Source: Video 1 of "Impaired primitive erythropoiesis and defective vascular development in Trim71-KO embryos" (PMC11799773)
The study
The authors compare mouse embryos lacking the RNA-binding protein Trim71 in all cells with wild-type littermates, from gastrulation to early organogenesis, looking at blood cells, blood vessels and the heart.

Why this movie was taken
It belongs to a set of recordings made to assess heart function in dissected embryos. This one shows a single wild-type (Trim71-WT) embryo at E10.5, the control. Embryos were dissected in PBS and filmed during preparation under a stereomicroscope (Olympus SZX10). It is one panel of ordinary colour light microscopy, with no fluorescent marker or stain; primitive red blood cells give a natural red colour. The paper mentions the heart and dorsal aorta as normally red at this stage, but nothing is labelled in the frames. No clock is printed and the frame interval is not given. The printed bar marks 100 pixels, not a physical length.

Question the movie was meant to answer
Does the heart of this embryo show any contractions while it is filmed and, if so, at what rate?

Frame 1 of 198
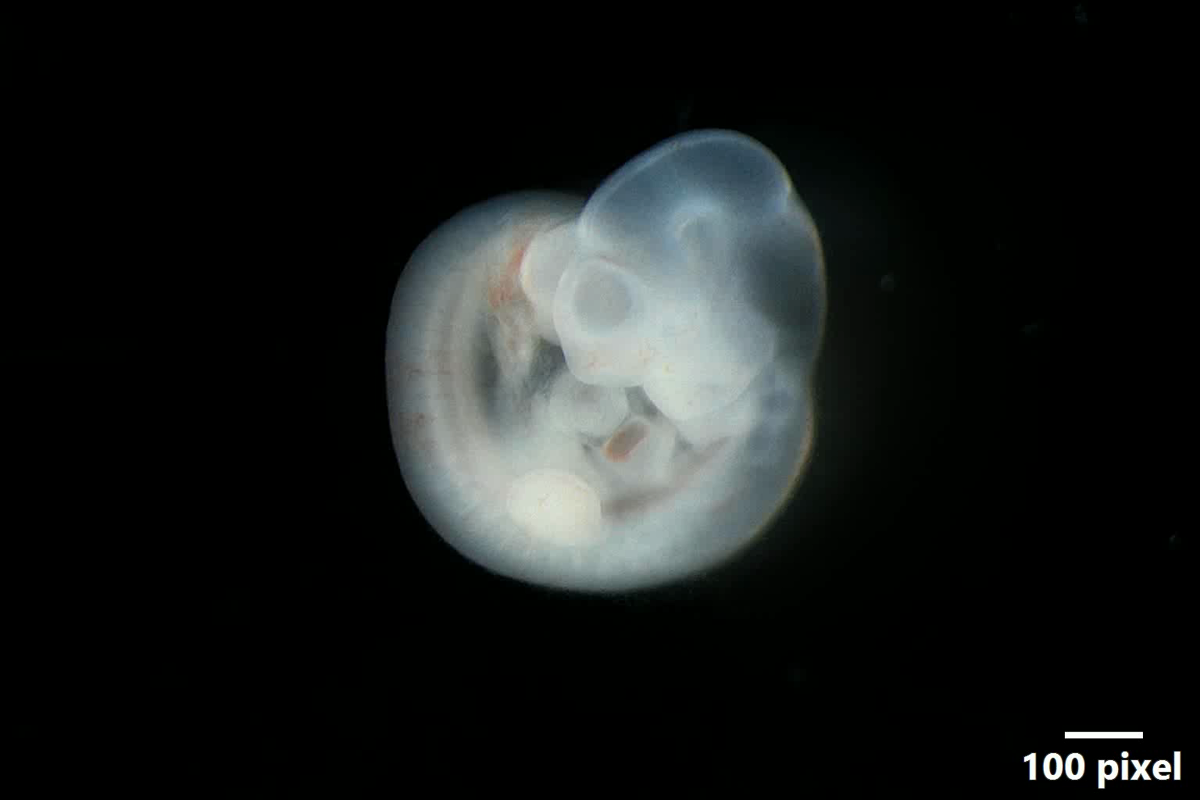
This is a whole E10.5 mouse embryo, of an age when the heart normally already drives a circulation, curled so that its heart lies between the face and the forelimb bud. At this stage the looped heart has a common atrium, a ventricle and an outflow tract but no complete septa. From other work, pacemaker cells near the venous inflow start each beat. Depolarisation spreads through coupled cardiomyocytes, and calcium entry drives actomyosin shortening: the atrium empties into the ventricle, which pushes blood through the outflow tract and arch arteries into the dorsal aortae. Haemoglobin in primitive erythrocytes makes this blood its own tracer, so a beating chamber should change in both shape and redness. As the wild-type control, this embryo shows what a Trim71-intact heart can do under these dissection conditions.

Here, blood fills an oblong chamber beside the forelimb bud, probably the atrium, while the rounded, paler bulge next to it, toward the face, is probably the ventricle, holding less visible blood. A dusky red streak along the adjacent body wall fits a large vessel, and more blood lies near the caudal body. The heart therefore contains blood, but one frame cannot separate atrial filling from stalled, pooled blood, nor show that blood is circulating. Cooling and PBS, which often lacks calcium, could slow any beat, and without a frame interval no absolute rate can be derived.

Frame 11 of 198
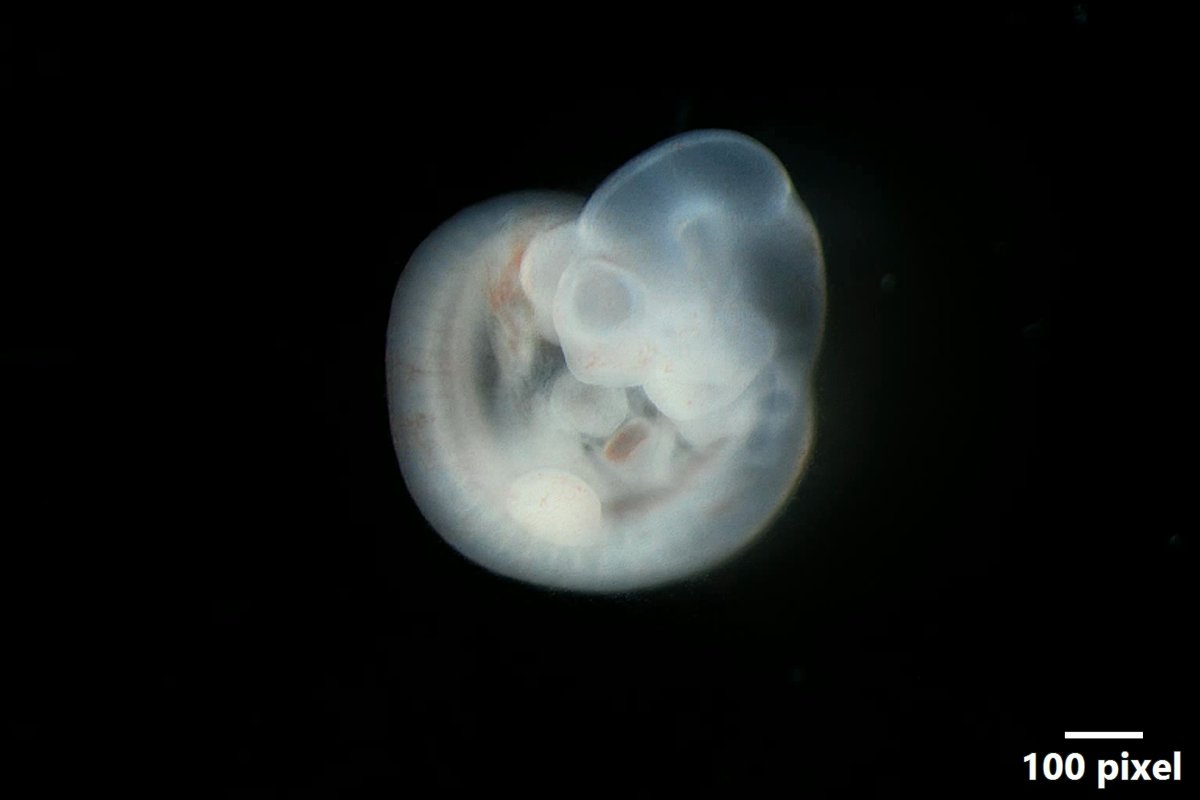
The ventricle stays compact for most of this stretch and then, in the last three or so frames, begins to widen slightly, while the full atrium stays quiet. The presumed atrium keeps its oblong outline and its blood, so no atrial squeeze is driving the change. The blood in the body-wall vessel shows no visible displacement, and the face and forelimb bud do not move, so the slight change belongs to the heart.

A ventricle that widens beside a full, unsqueezed atrium is probably relaxing at the end of a contraction that began before filming: calcium is pumped back, cross-bridges detach and the wall recoils. A slack ventricle starting to fill passively would look much the same, and the change is still too small to call a beat. Complete arrest becomes less likely but is not excluded. In warmed culture, mouse hearts around this age beat about two times per second (109 per minute at E9.5 and 124 at E12.5, PMC3229565). Cooling slows pacemaker firing, and low external calcium weakens contraction, so long quiet intervals would not be surprising here. Without a frame interval, the length of this hold is unknown.

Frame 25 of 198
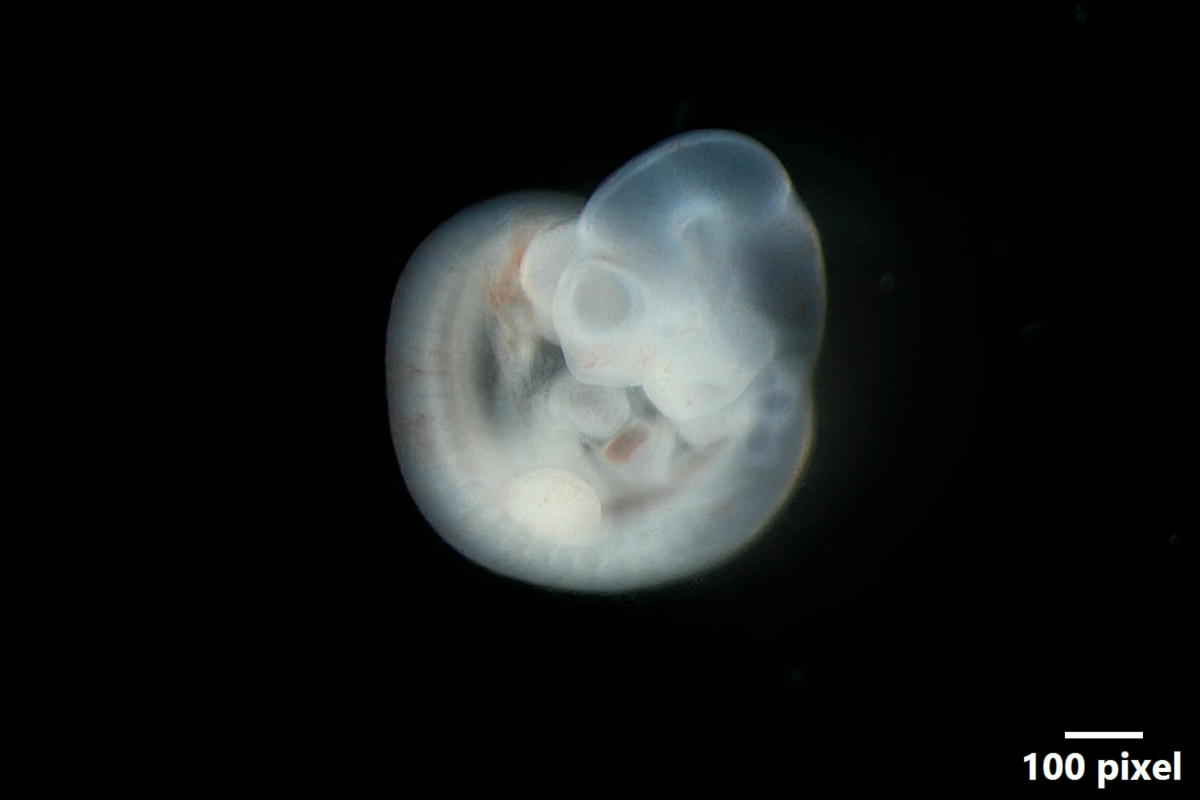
The ventricle re-expands while the atrium stays full, so this heart is moving through a cycle and is not arrested. Most of the change comes early, by about frame 16: the ventricle spreads from a compact bulge to a broader oval lying closer to the atrium. Over the same frames the presumed atrium tilts from a steep oblong to a slightly flatter shape without losing redness. The eye, face and forelimb bud keep their positions, so the movement arises within the heart. Both shapes then hold almost unchanged to frame 25.

An atrial contraction should shrink and pale the atrial blood pool, and it does neither. Ventricular relaxation therefore fits better: the wall recoils as cross-bridges detach, pulls gently on the shared atrioventricular canal and probably draws in a little blood. This would make the compact ventricle at the start of the recording the end of an earlier contraction. The long hold that follows fits diastole, with both chambers relaxed. No full cycle has been seen yet, so there is nothing from which to count a rate.

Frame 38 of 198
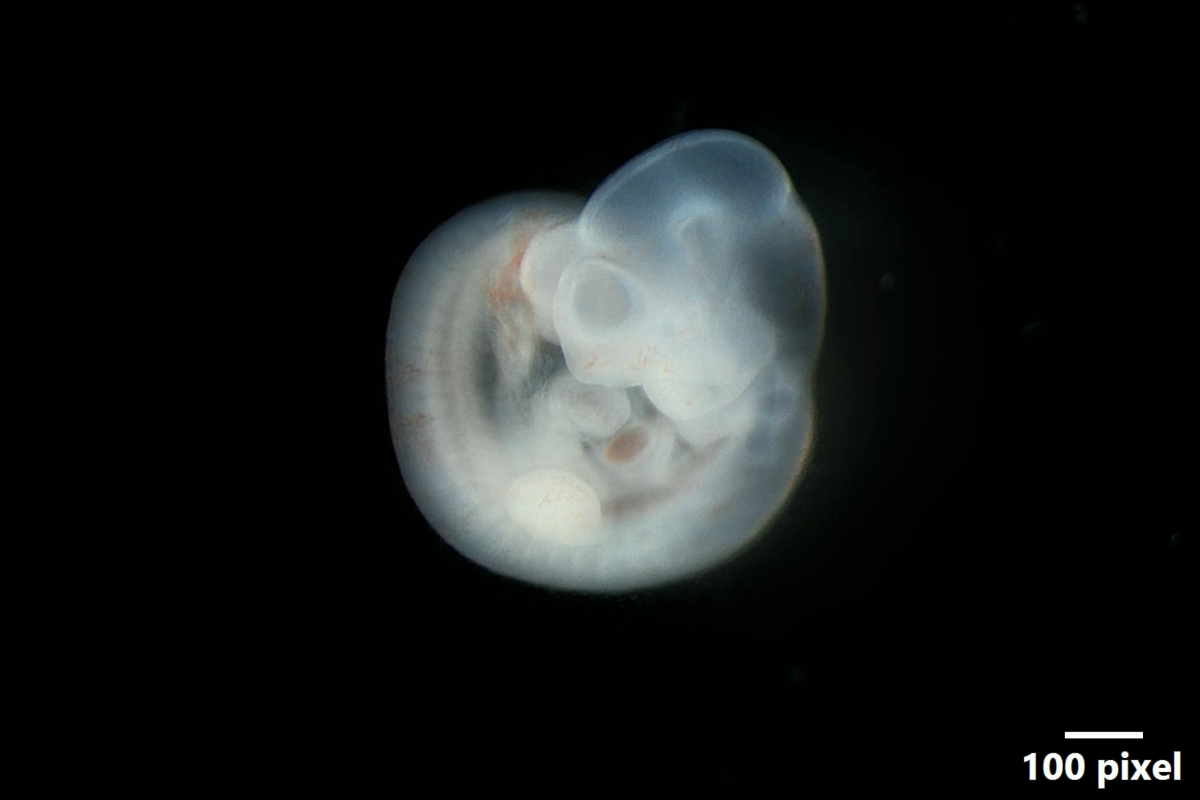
The heart rests in diastole for most of this interval, then the atrium starts to contract at its very end. Until about frame 36 both chambers hold their shapes, with the atrium full and the ventricle broad. By frame 38 the presumed atrium has changed from an angular oblong to a shorter, plumper oval. Its far end has drawn in, and its upper part, which looked greyer, has become as red as the rest. The ventricle stays broad, and the eye and forelimb bud stay in place.

Atrial muscle shortening along the chamber's length would gather the same blood into a shorter, thicker pool before much of it leaves, which explains why the pool becomes redder as it shortens. Relaxation with further filling is less likely, because the pool gets shorter, not longer. Slow depolarisation of pacemaker cells probably filled the long rest before this, ending when they reached threshold. There is no clear emptying yet, so the contraction is only beginning.

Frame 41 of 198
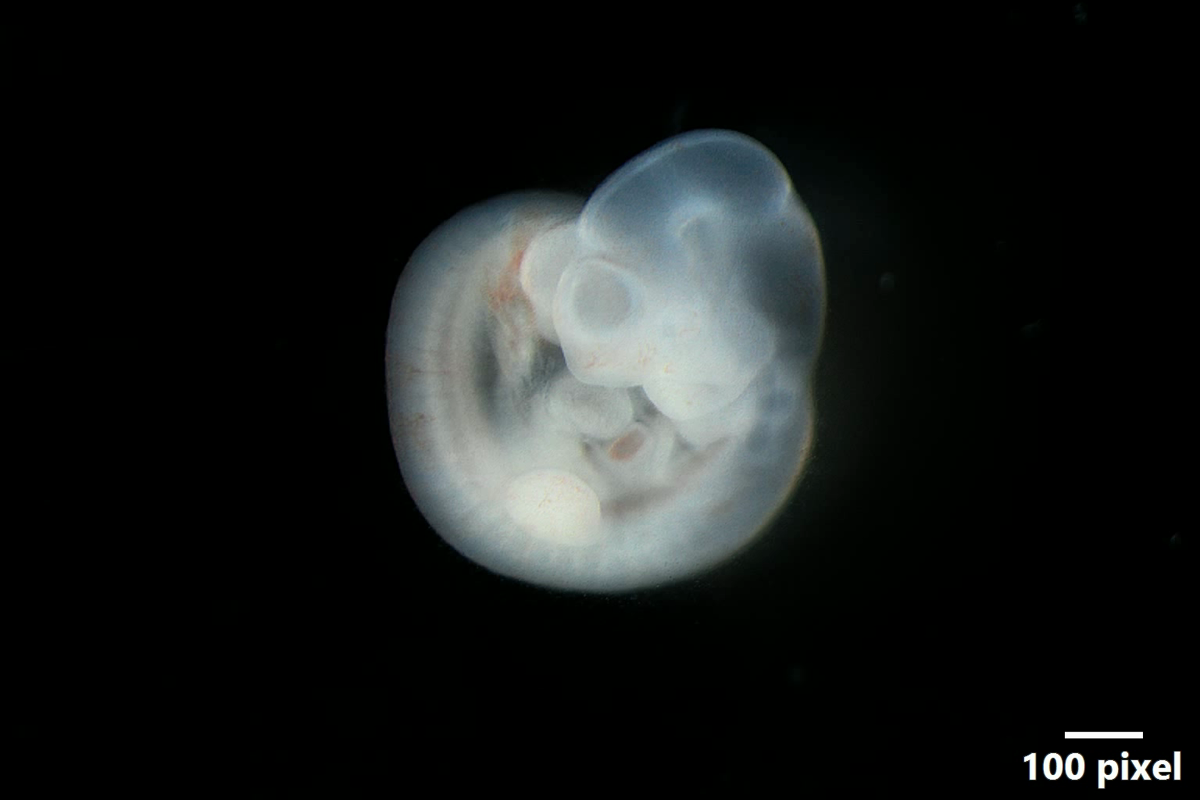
The atrium now contracts and expels part of its blood, the clearest sign so far that this heart is beating. The presumed atrium's blood pool, already rounded at frame 38, shortens and then narrows, losing about a third of its visible area by frame 41. It ends as a slimmer, duller oval with a pale rim, probably the wall, beside it. At the same time the neighbouring ventricle bulges toward the atrium and becomes a broader, smoother oval, while the eye and forelimb bud stay in place.

These opposite changes fit atrial cardiomyocytes shortening and pushing blood into a relaxed ventricle. The ventricle darkens and reddens very slightly as it swells, as expected if erythrocytes enter it behind a thicker, paler wall, although some backflow toward the veins remains possible. This also supports reading frame 38 as the start of the squeeze. The contraction takes only three or four frames after a rest of about twenty, so it is brief compared with the pause. One atrial beat gives no rate yet, and the frame interval is unknown.

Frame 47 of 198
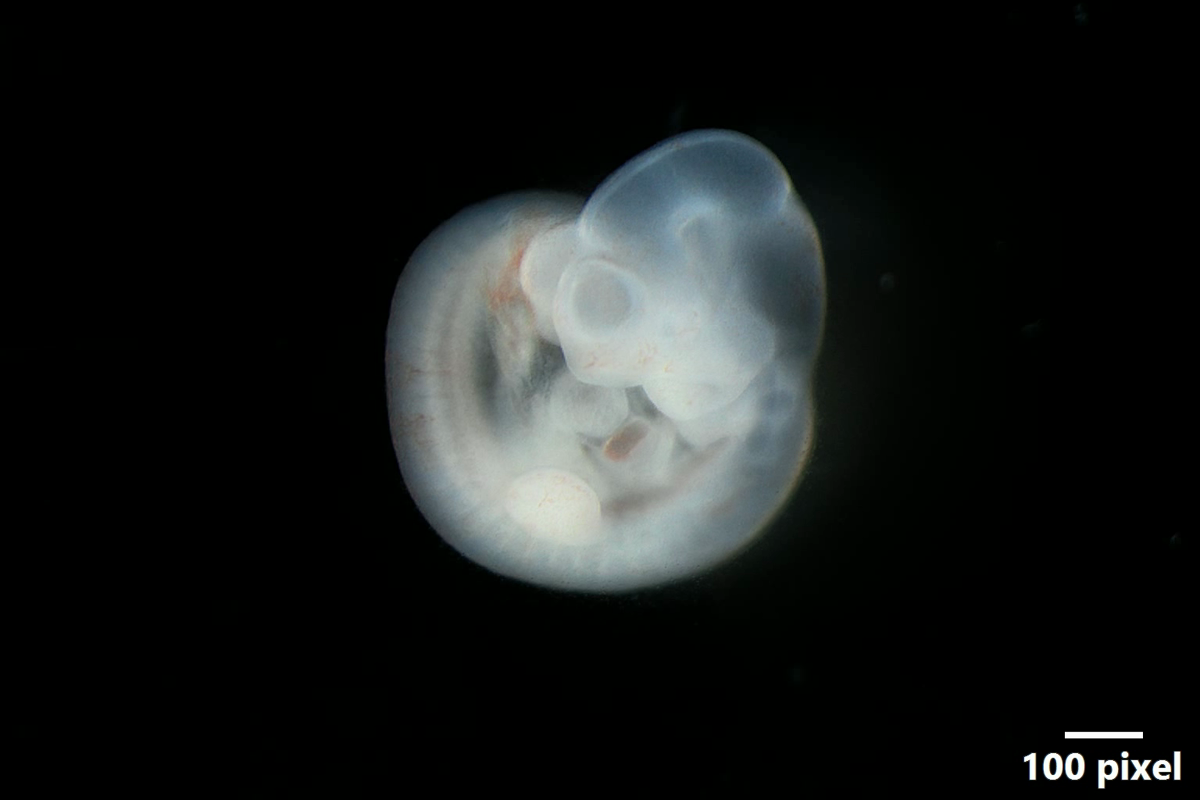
The heart now completes the beat: the ventricle contracts as the atrium relaxes and refills. The ventricle pulls in from the broad oval it had at frame 41 to a smaller, rounder, paler bulge. Its margin draws back from the atrium, opening a wider gap. Over the same frames the presumed atrium's blood pool lengthens, widens and deepens in redness until it is oblong again, while the eye and forelimb bud stay put.

This reversal follows directly from the atrial emptying, so the chambers work in alternation, atrium first. In other embryonic hearts this order comes from slow conduction through the atrioventricular canal, which delays ventricular excitation; that probably applies here. Venous inflow is the likeliest source of the refill, though backflow from the ventricle could add to it because valves are still only cushions. The paler ventricle fits thickening muscle or blood leaving it, but ejection into the aortae is not visible. Contraction is thus well supported, with the rate per second still undetermined.

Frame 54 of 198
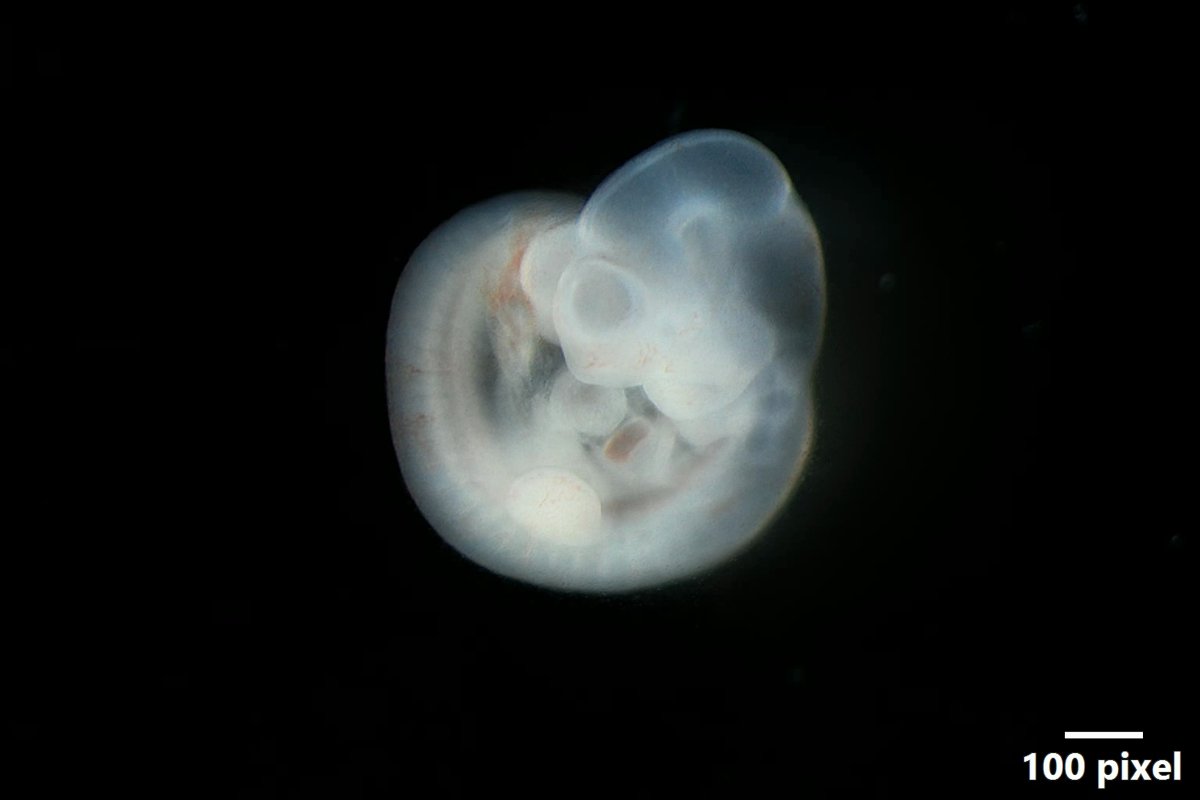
The ventricle finishes its contraction and then stays compact, while the atrium adds a little more blood and rests full. Up to about frame 51 the ventricle draws in slightly further to a round bulge and keeps a wide gap from the atrium and face. The presumed atrium's oblong pool gains only a few per cent over the same frames, its upper end still greyer than the rest, and shows no new narrowing. After that both chambers nearly hold their shapes.

A faint dusky tint develops at the centre of the ventricle in the second half of the interval. Because the ventricle is at its smallest then, filling is an unlikely cause. The tint carries no added redness, so thickened, folded trabecular muscle could produce it as well as leftover blood in a narrowed lumen. The held shape fits ventricular cardiomyocytes keeping tension until calcium is cleared, though a slack ventricle that has not begun to fill could look similar. The quiet interval follows a clear contraction, so it supports slow beating rather than arrest.

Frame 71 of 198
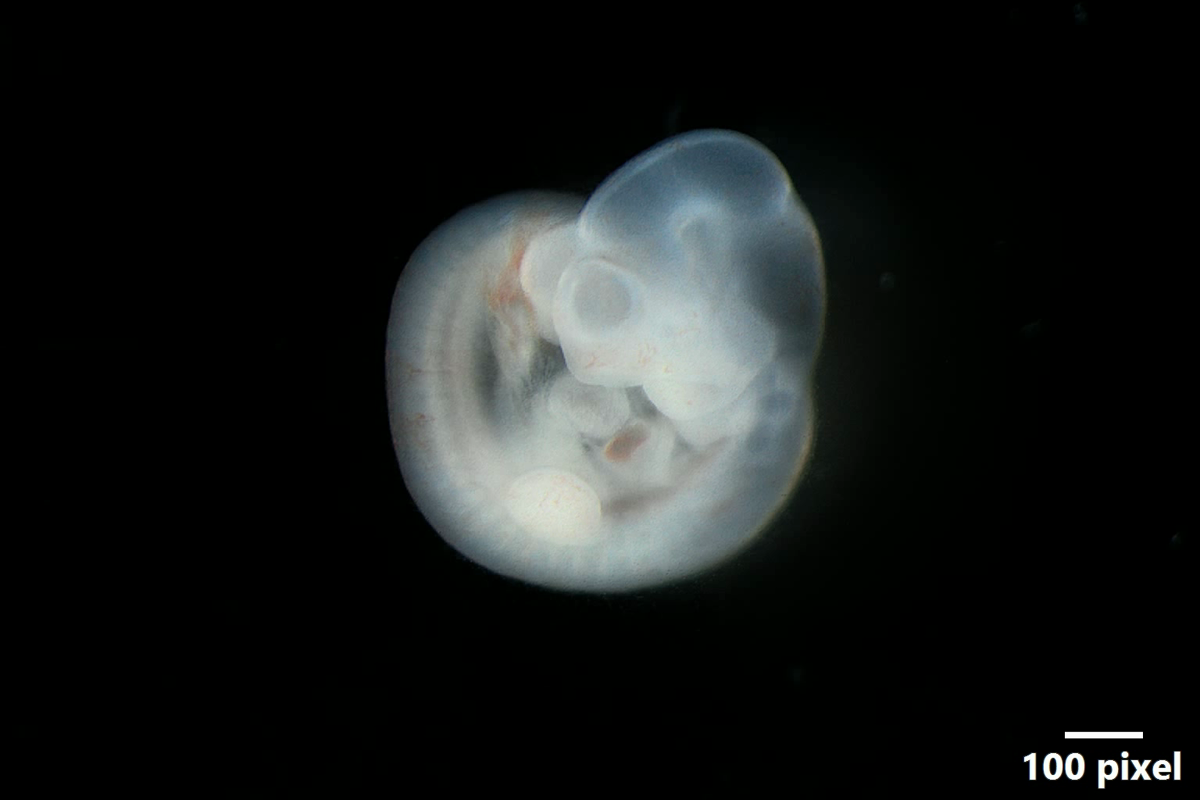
The ventricle relaxes and probably starts to fill passively, and then the heart rests in diastole. Between about frames 55 and 62 the ventricle spreads from a compact bulge to a broad oval that closes part of the gap between it and the atrium. The presumed atrium's blood pool tilts from a steep oblong to a slightly flatter, tapered shape and loses under a tenth of its area, far less than in its contraction. It regains part of this by frame 71, and the eye and forelimb bud stay in place.

Recoil of the ventricular wall, drawing a little blood through the atrioventricular canal, fits this small loss, and slow venous inflow would replace it. The same step occurred before frame 16, roughly 46 frames earlier, so a cycle of about that length is likely. Two similar steps cannot establish regularity, and the rate per second remains unknown.

Separately, blood beside the caudal body has been creeping along the groove between trunk and head since about frame 30. The spread is smooth rather than beat by beat, so slow drainage, perhaps from vessels cut at dissection, fits better than pulsed arterial flow.

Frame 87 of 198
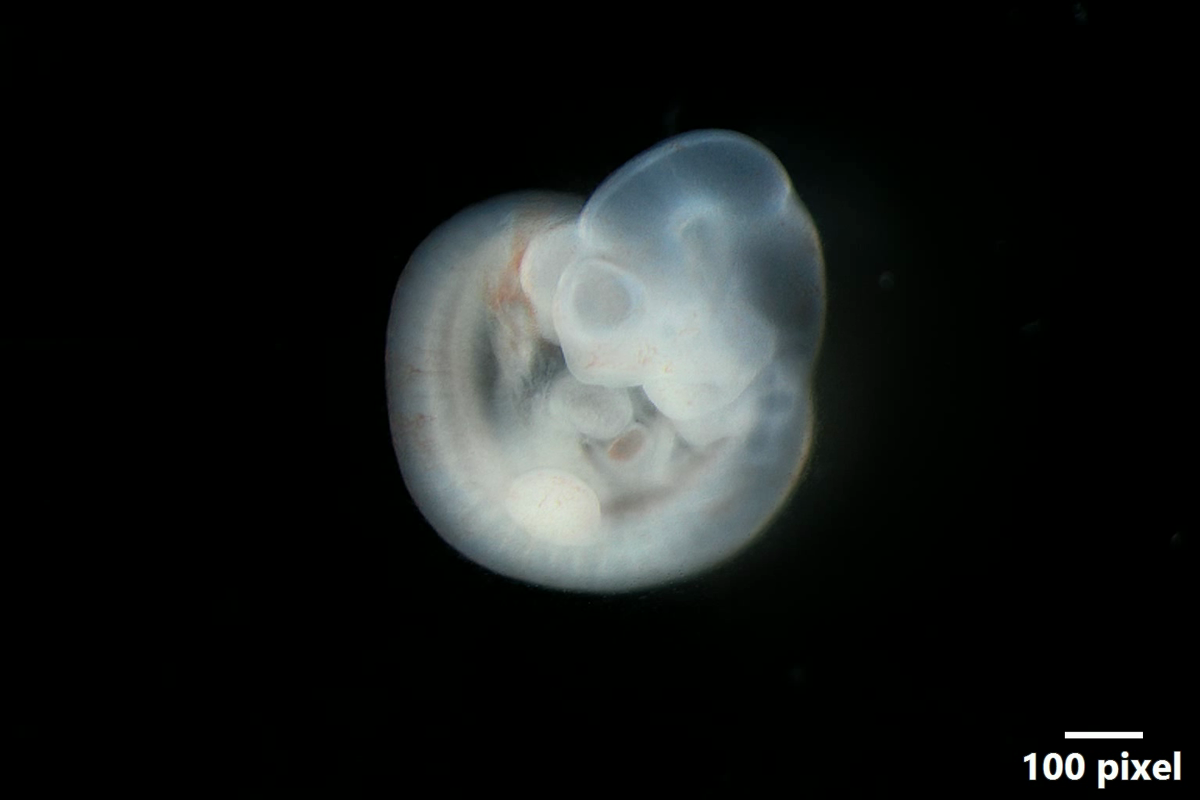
The atrium contracts a second time and fills the ventricle, so the heart is repeating its cycle. The presumed atrium holds its full, tapered blood pool through about frame 82, even gaining a little. The pool then shortens into an evenly red oval by frame 84 and by frame 87 has shrunk by about 40 per cent to a smaller, paler oval, with a pale rim along its upper side. The ventricle bulges toward it, becomes smoother and darkens slightly, as expected if it receives that blood.

This matches frames 38 to 41, giving one beat per roughly 46 frames. The squeeze comes about 25 frames after the ventricle widened, so passive filling occupied most of the interval and the atrium added the last portion. The small gain in the atrial pool beforehand fits slow venous return while the muscle was slack. Pacemaker cells were probably depolarising toward threshold during the same wait. The rate per second still needs the frame interval.

